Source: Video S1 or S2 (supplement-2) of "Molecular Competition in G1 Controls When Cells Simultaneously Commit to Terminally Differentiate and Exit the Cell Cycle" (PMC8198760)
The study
The authors image mouse OP9 preadipocytes live to follow fat-cell differentiation and the cell cycle together in single cells. Differentiation is normally induced with a hormone cocktail (DMI) for 48 h, then insulin alone.

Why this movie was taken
It tracks single cells of what appears to be the triple-reporter line. Panels: PPARg (green), citrine-tagged endogenous PPARG, the master regulator of adipogenesis; Geminin (red), the mCherry APC/C reporter, which drops in mitosis and rises again near the end of G1; CDK2 (blue), a DHB-mTurquoise activity sensor, normally read from its distribution between nucleus and cytoplasm; H2B (grey), nuclei. Coloured outlines appear to be segmented nuclei. Bottom right: time traces, apparently in the same colours, drawn in full from the start, with moving dots marking the current time; the axis runs to about 119 h. Solid and dashed vertical lines near 19 and 64 h are unlabelled, possibly medium changes. No scale bar.

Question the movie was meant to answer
How do PPARG level, APC/C reporter and CDK2 activity change over time in the same cell?

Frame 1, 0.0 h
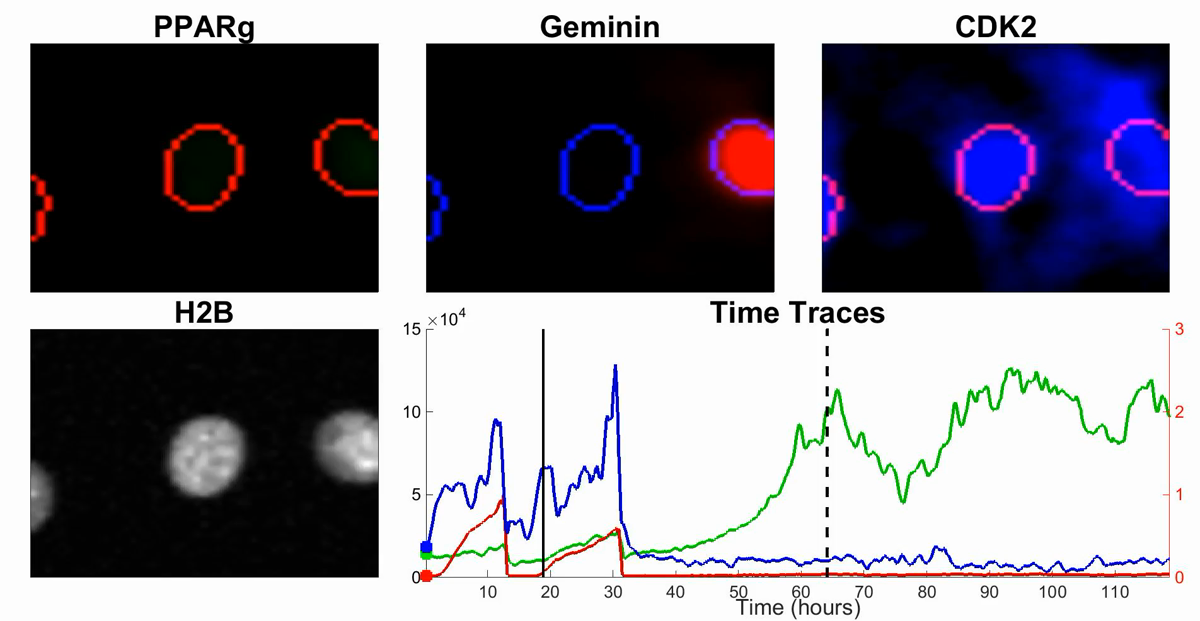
OP9 preadipocytes are committed fat-cell precursors that can still divide. Each faces two linked choices: enter another cell cycle, or build up PPARG until, as known from other work, positive feedback with factors such as C/EBPα locks in the fat-cell fate. The reporters let both be read in one nucleus. APC/C-Cdh1 destroys the Geminin reporter during G1, so it accumulates only once APC/C is switched off near S-phase entry. CDK2 phosphorylates the DHB sensor and drives it out of the nucleus. Citrine reports endogenous PPARG protein, and H2B marks chromatin for tracking. The experiment asks whether PPARG climbs while the cell cycles or after it stops, and how division and differentiation constrain each other.

The tracked central cell is now in a G1- or G0-like state: its Geminin reporter is undetectable, so APC/C is active, and its DHB sensor is concentrated in the nucleus, so CDK2 activity is low. One frame cannot separate early G1 from quiescence. Its neighbour has abundant Geminin and more DHB outside the nucleus, placing it probably in S or G2, so the population is unsynchronised. PPARG is barely above background in both nuclei, and the tracked cell's round, evenly textured H2B indicates interphase in an undifferentiated precursor.

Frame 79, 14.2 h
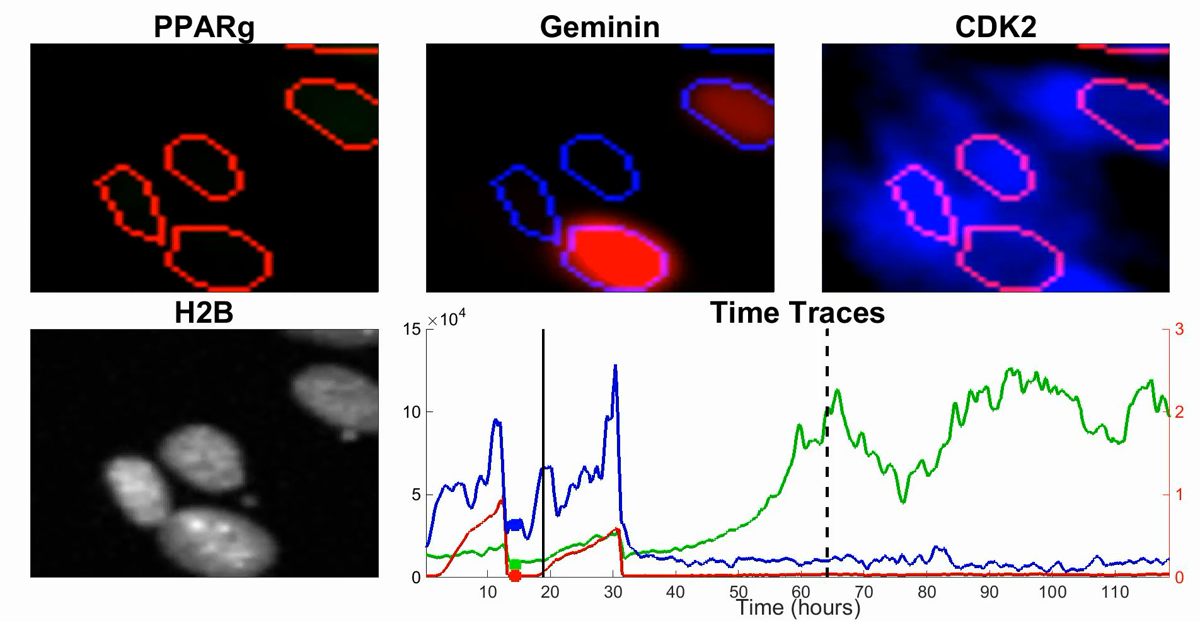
The tracked preadipocyte has gone through S, G2 and mitosis, so the starting state was G1 shortly before cycle entry rather than lasting quiescence. CDK2 acted first: by 2.4 h the DHB sensor had left the nucleus while Geminin was still near zero. Geminin then accumulated from about 3 h, so APC/C-Cdh1 had been switched off, and it kept climbing for roughly 10 h as the nucleus enlarged about 1.5-fold.

At 12.4 h the chromatin is condensed into a lobed mass and Geminin and DHB fill the cytoplasm, so the nuclear envelope has broken down. By 12.8 h two chromatin masses have separated and Geminin is almost gone, as expected when APC/C is released at anaphase. The two small Geminin-negative nuclei are therefore the daughters. At 13.5 h a small H2B-positive body appears beside the tracked daughter, probably a micronucleus made from chromatin left out of the main mass. DHB has partly returned to the nucleus, yet CDK2 activity remains above its starting value. In other cell types, such intermediate activity after mitosis marks daughters heading for another cycle.

PPARG stays low; its small rise and fall around division probably reflects growth and partitioning, not differentiation.

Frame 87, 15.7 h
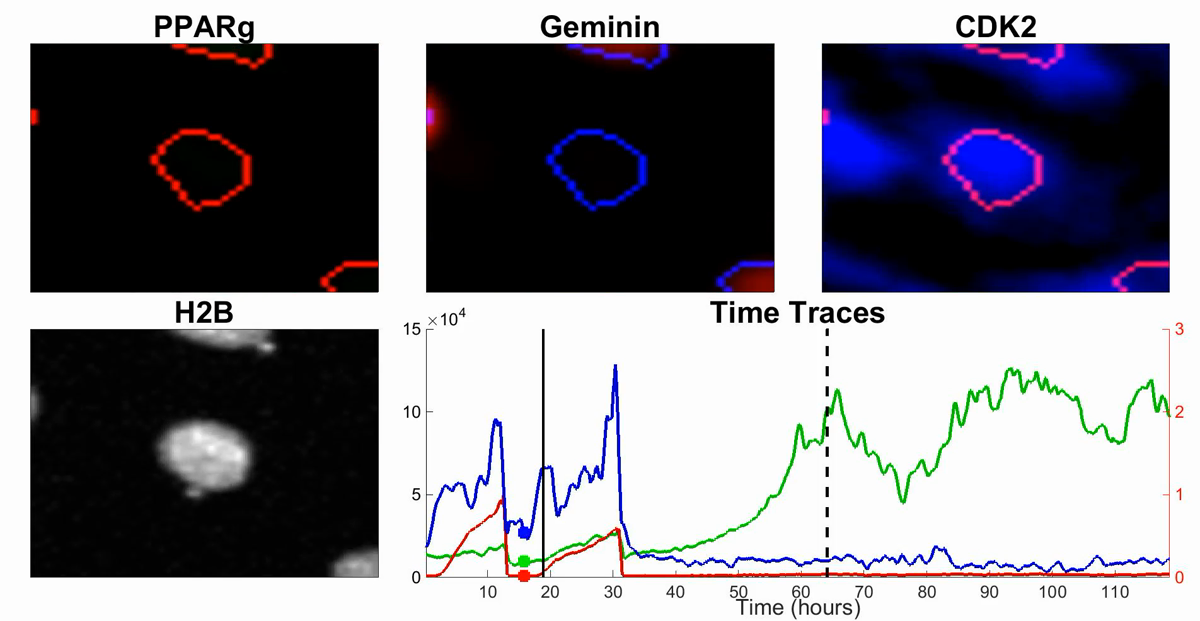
The tracked daughter is in G1 of a new cell cycle, with APC/C-Cdh1 still destroying Geminin: its reporter stays at background while a neighbour outside G1 remains strongly positive. CDK2 activity wavers, then slips slightly: DHB spreads fairly evenly across nucleus and cytoplasm around 15 h, then is clearly concentrated in the nucleus by 15.7 h. This is probably phosphatases returning unphosphorylated sensor to the nucleus faster than cyclin E/A-CDK2 exports it. The dip is small and activity stays above the 0 h level. The pre-drawn trace shows CDK2 rising again soon and Geminin following near 19 h, so this is a short G1, not cell-cycle exit.

The nucleus becomes rounder and larger, consistent with post-mitotic re-expansion, as the cell moves away from its sister. The small H2B-positive body that appeared just after division travels with the nucleus, which favours a micronucleus over loose debris, though H2B alone cannot prove it.

PPARG remains flat and low, so a brief G1 with low CDK2 activity is not enough here to start differentiation.

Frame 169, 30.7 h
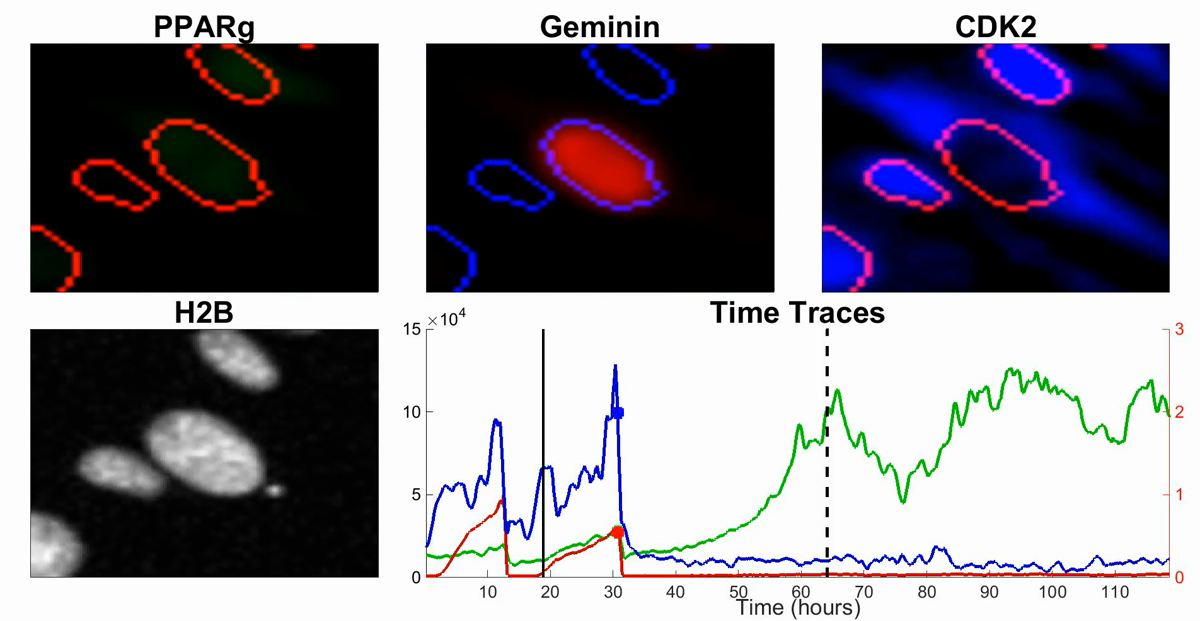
The tracked preadipocyte has passed through a second S phase and is now probably in late G2. CDK2 again led: the DHB sensor had left the nucleus by 18.3 h, while Geminin was still at background. CDK2 activity therefore rose before the solid line near 19 h; if that line marks DMI addition, the cell was already heading into this cycle. Geminin then climbed for about 11 h with APC/C-Cdh1 off, while the nucleus enlarged. CDK2 activity wavered until about 28 h, then surged, and DHB is now strongly excluded from a nucleus whose H2B shows no mitotic condensation. The micronucleus-like body is still beside this nucleus, so the cell carried it through the whole cycle.

The PPARG trace rises about 2.4-fold from 19 h, more than in the first cycle. It behaves as total nuclear PPARG, following brightness times nuclear area. The nucleus grew by about a third, so concentration rose less, about 1.8-fold. Growth thus explains part of the rise and adipogenic induction plausibly the rest, so early PPARG accumulation is compatible with cycling. Adjacent Geminin-negative nuclei retain DHB, indicating low CDK2 activity and G1 or exit. Their PPARG is also low, so cell-cycle arrest alone is probably not sufficient for a large rise.

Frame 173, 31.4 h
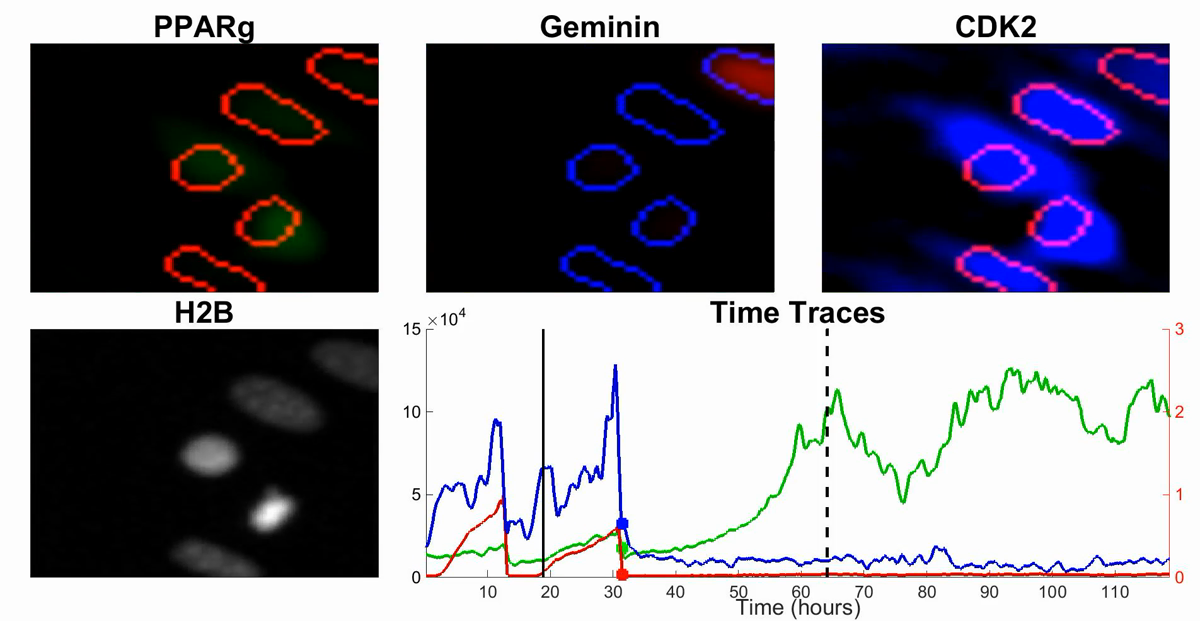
The tracked preadipocyte goes from G2 through mitosis in well under an hour. By 31.0 h its chromatin has condensed into a compact bar, the cell has rounded up, and Geminin, DHB and PPARG have spread through the cytoplasm, so the nuclear envelope has broken down. Geminin is still abundant, placing the cell before anaphase. At the next time point two chromatin masses have separated and Geminin is almost gone, as expected once APC/C-Cdc20 is released from the spindle checkpoint. The micronucleus-like body is no longer separate; the sister's chromatin carries a small bump and the tracked daughter's does not, so the sister may have inherited it.

The first part of the CDK2 drop is probably sensor mixing after envelope breakdown, not lost kinase activity. The daughters' real state can be read only once their nuclei have re-formed.

PPARG brightens as rounding packs the cell's protein into a smaller, thicker body. Its trace, which follows total nuclear PPARG, has already fallen by about a third. Sharing the mother's PPARG between two daughters would explain that, so the fall is no sign of lost PPARG expression.

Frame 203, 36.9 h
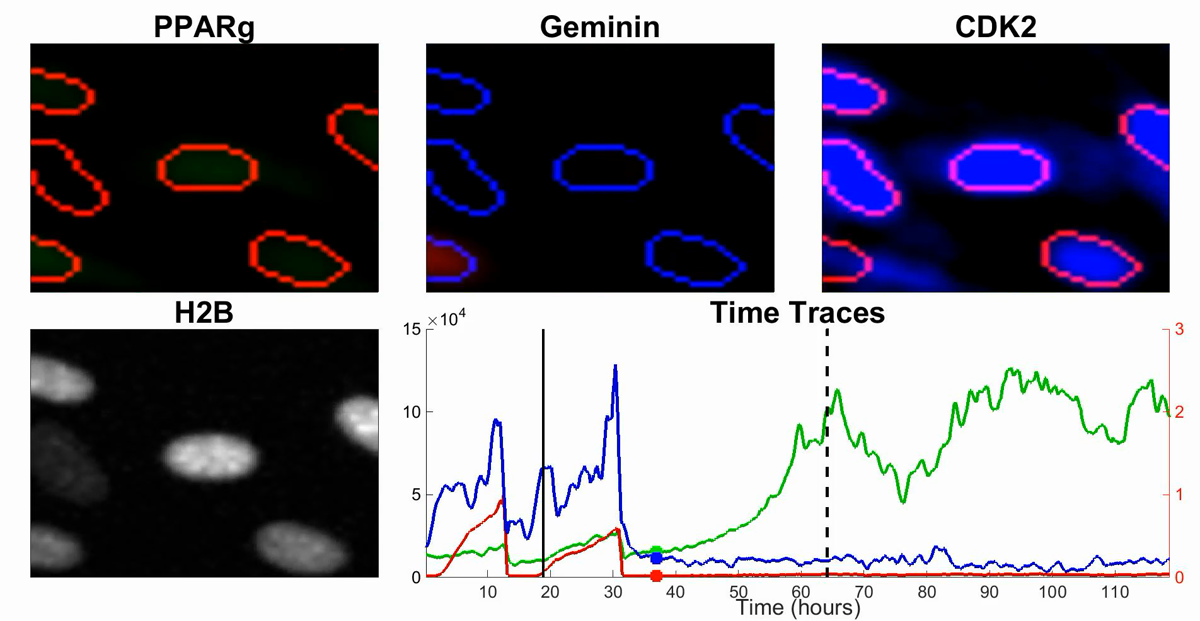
The tracked daughter is entering a low-CDK2 G1 or G0-like state. The DHB sensor is already concentrated in its re-formed nucleus by 32.3 h and strongly nuclear by 34.1 h, so the continuing fall reflects real loss of CDK2 activity rather than mitotic mixing. The trace drops below its 0 h level by about 33 h and settles there, whereas after the first division CDK2 stayed intermediate and soon rose again. CDK inhibitors such as p21 or p27 probably hold it down, as known in other cells, but they are not imaged. Geminin stays at background, consistent with active APC/C-Cdh1. The nucleus expands and elongates as its chromatin decondenses, completing a normal mitotic exit.

Total nuclear PPARG halves by 31.8 h, as expected from partitioning, then recovers only slightly. The nucleus is also about half the size, so PPARG concentration is not lost: by 36.9 h it is already about a third above its G2 level. CDK2 shutdown nevertheless precedes the main PPARG climb. Most neighbours also have nuclear DHB, but one Geminin-positive nucleus at 36.9 h shows that arrest is not universal.

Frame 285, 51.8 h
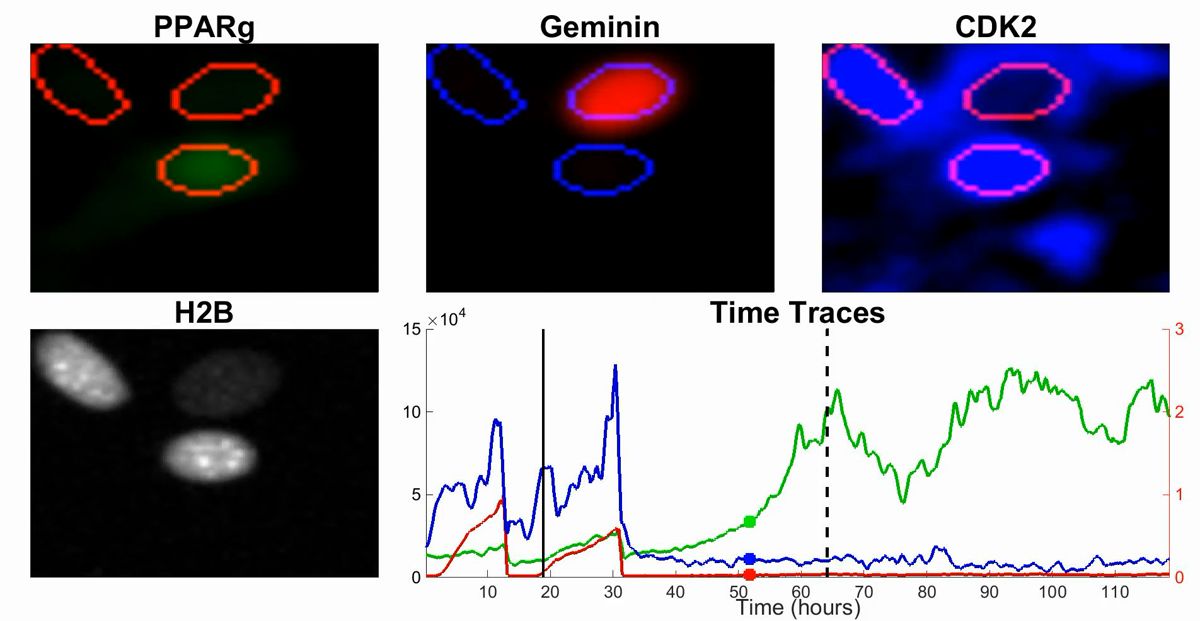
The tracked preadipocyte stays out of the cell cycle and begins its main PPARG build-up. Total nuclear PPARG roughly doubles over 15 h, slowly until about 42 h and then faster, and passes the amount its undivided mother held near 48 h. The nucleus barely enlarges, so growth does not explain the rise. PPARG is known to turn over within hours, so the cell must be sustaining higher synthesis or slower degradation. If the solid line marks DMI addition, the acceleration comes about 24 h later, when PPARG also speeds up in other OP9 cells as C/EBPα and then FABP4 feedback engage [PMC9721491]; one trace cannot prove either loop or show commitment.

CDK2 activity stays low, with DHB strongly nuclear throughout, and Geminin stays at background, consistent with G0-like arrest. PPARG may reinforce this by inducing CDK inhibitors such as p21.

The tracked cell is not alone: from 47 to 50 h a passing neighbour with nuclear DHB and no Geminin matches its PPARG concentration. At 51.8 h an adjacent Geminin-rich cell excludes DHB, placing it in S/G2, and has little PPARG, while another neighbour with nuclear DHB is also PPARG-low. Low CDK2 activity therefore accompanies the rise without being sufficient for it.

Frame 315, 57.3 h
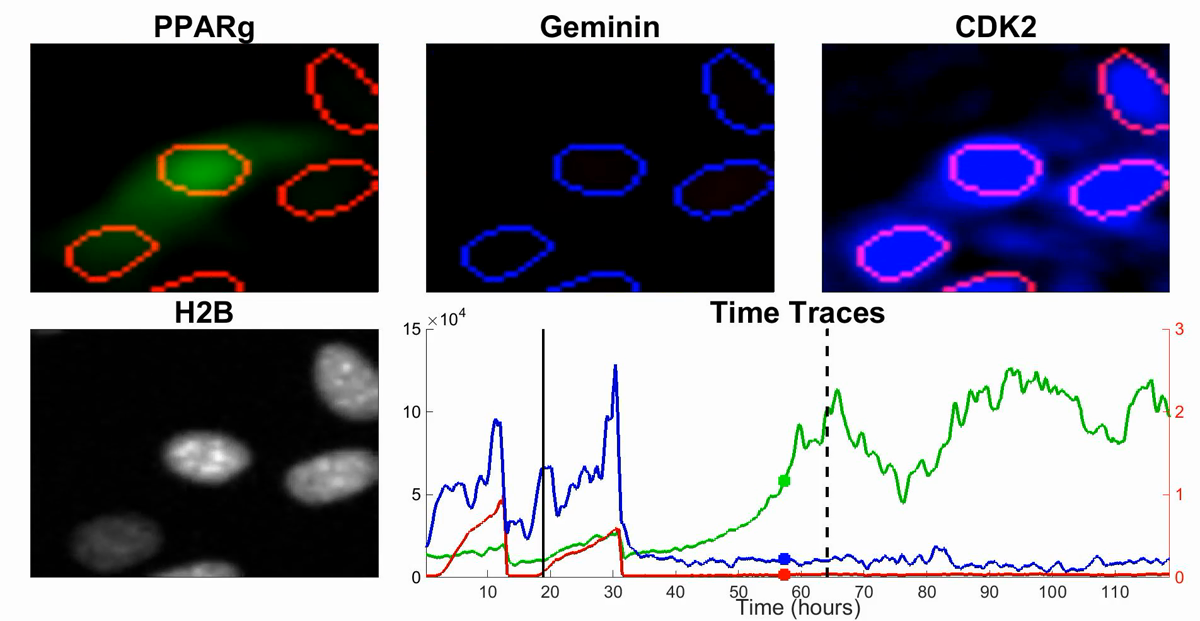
The tracked preadipocyte is accelerating its PPARG build-up while staying out of the cell cycle. PPARG rises about 1.7-fold in 5.5 h, a doubling time near 7 h compared with roughly 15 h over the previous interval, while the nucleus stays about the same size. This speeding-up fits positive feedback, probably through C/EBPα, although slower PPARG degradation could contribute. If the vertical lines bracket DMI treatment, the hormones are still present, so the rise does not yet show self-sustaining commitment.

CDK2 activity stays flat, with DHB strongly nuclear, and Geminin stays at background, so the PPARG acceleration needs no further change in either reporter.

By 57.3 h, several nearby cells also have nuclear DHB and no Geminin, yet little PPARG, strengthening the view that arrest alone is insufficient. The weak PPARG signal over one neighbour may come from the tracked cell's overlapping cytoplasm. The tracked cell remains elongated and keeps changing neighbours, so it has not visibly rounded into an adipocyte.

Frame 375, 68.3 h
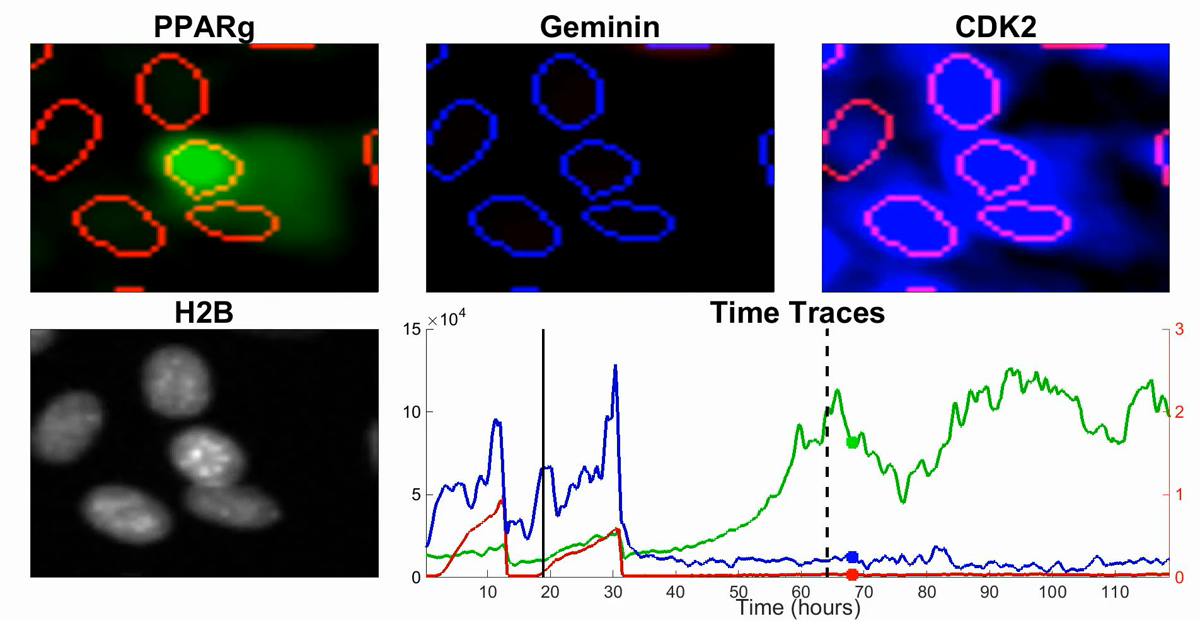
The tracked preadipocyte reaches high PPARG, then begins losing some of it around the dashed line. PPARG jumps about 1.5-fold by 60 h, dips and pauses, peaks near 66 h at roughly twice its 57 h level, and falls by about a quarter by 68.3 h. These steps are less smooth than the earlier climb. The nucleus becomes smaller and rounder, but the trace follows total nuclear PPARG, so compaction alone should not raise it; thicker PPARG-bearing cytoplasm over the nucleus could still add to the second peak. If the dashed line marks DMI removal, the fall probably reflects lost hormone-driven synthesis exposing PPARG's rapid turnover. Whether feedback can now sustain PPARG alone is being tested.

CDK2 activity stays low and Geminin stays at background, so neither the surge nor the fall involves cell-cycle re-entry. A few passing neighbours show moderate PPARG, nearly half the tracked cell's concentration near 66 h, while adjacent arrested cells remain low and one Geminin-positive cell appears at the edge, so cells respond unequally to the same medium.

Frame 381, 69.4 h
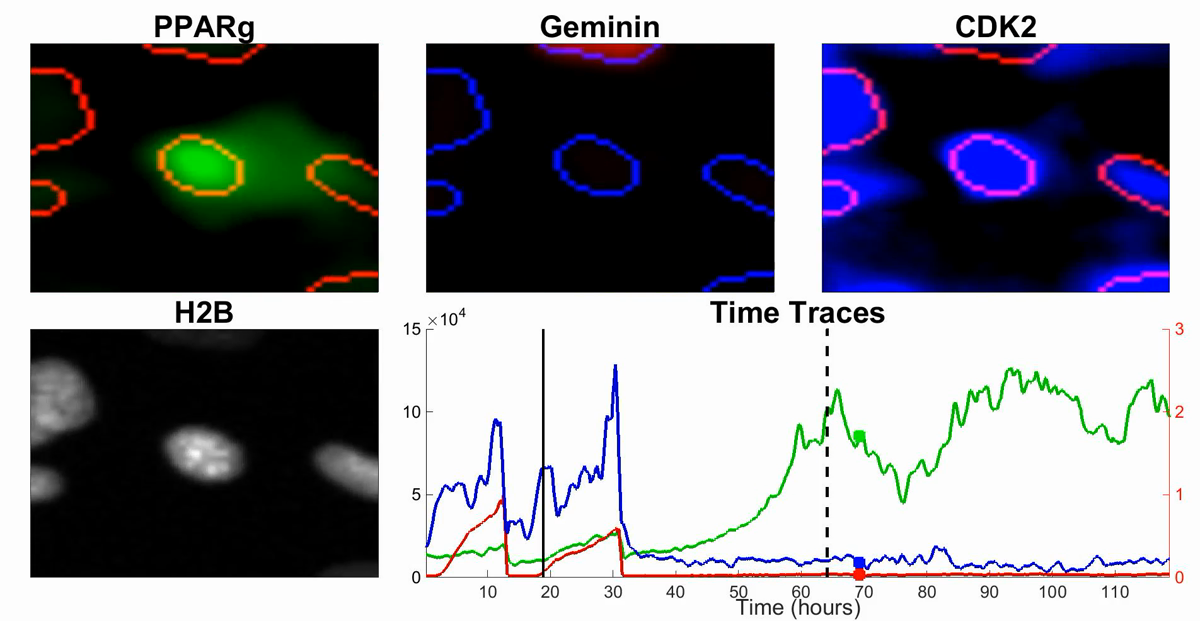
The tracked preadipocyte stays arrested and PPARG-high, and its PPARG decline pauses for about an hour. The trace dips slightly at 68.4 h, then regains a few percent. A change this small could come from the nucleus briefly rounding and then becoming oval again, so it does not show feedback taking over; the pre-drawn trace resumes falling until about 76 h.

Geminin stays at background and DHB strongly nuclear, so APC/C remains active and CDK2 low. The slight CDK2 dip comes as crowding neighbours move away, so losing their DHB signal from around the nucleus may explain it better than a real change in kinase activity.

With the cell isolated, the weaker cytoplasmic PPARG-channel signal shows a broad body lying mostly to one side of the nucleus and changing shape within minutes. The cell is therefore still spread and motile, not visibly rounded like a mature adipocyte. A Geminin-positive, PPARG-low neighbour at the edge shows that some cells still cycle after the dashed line.

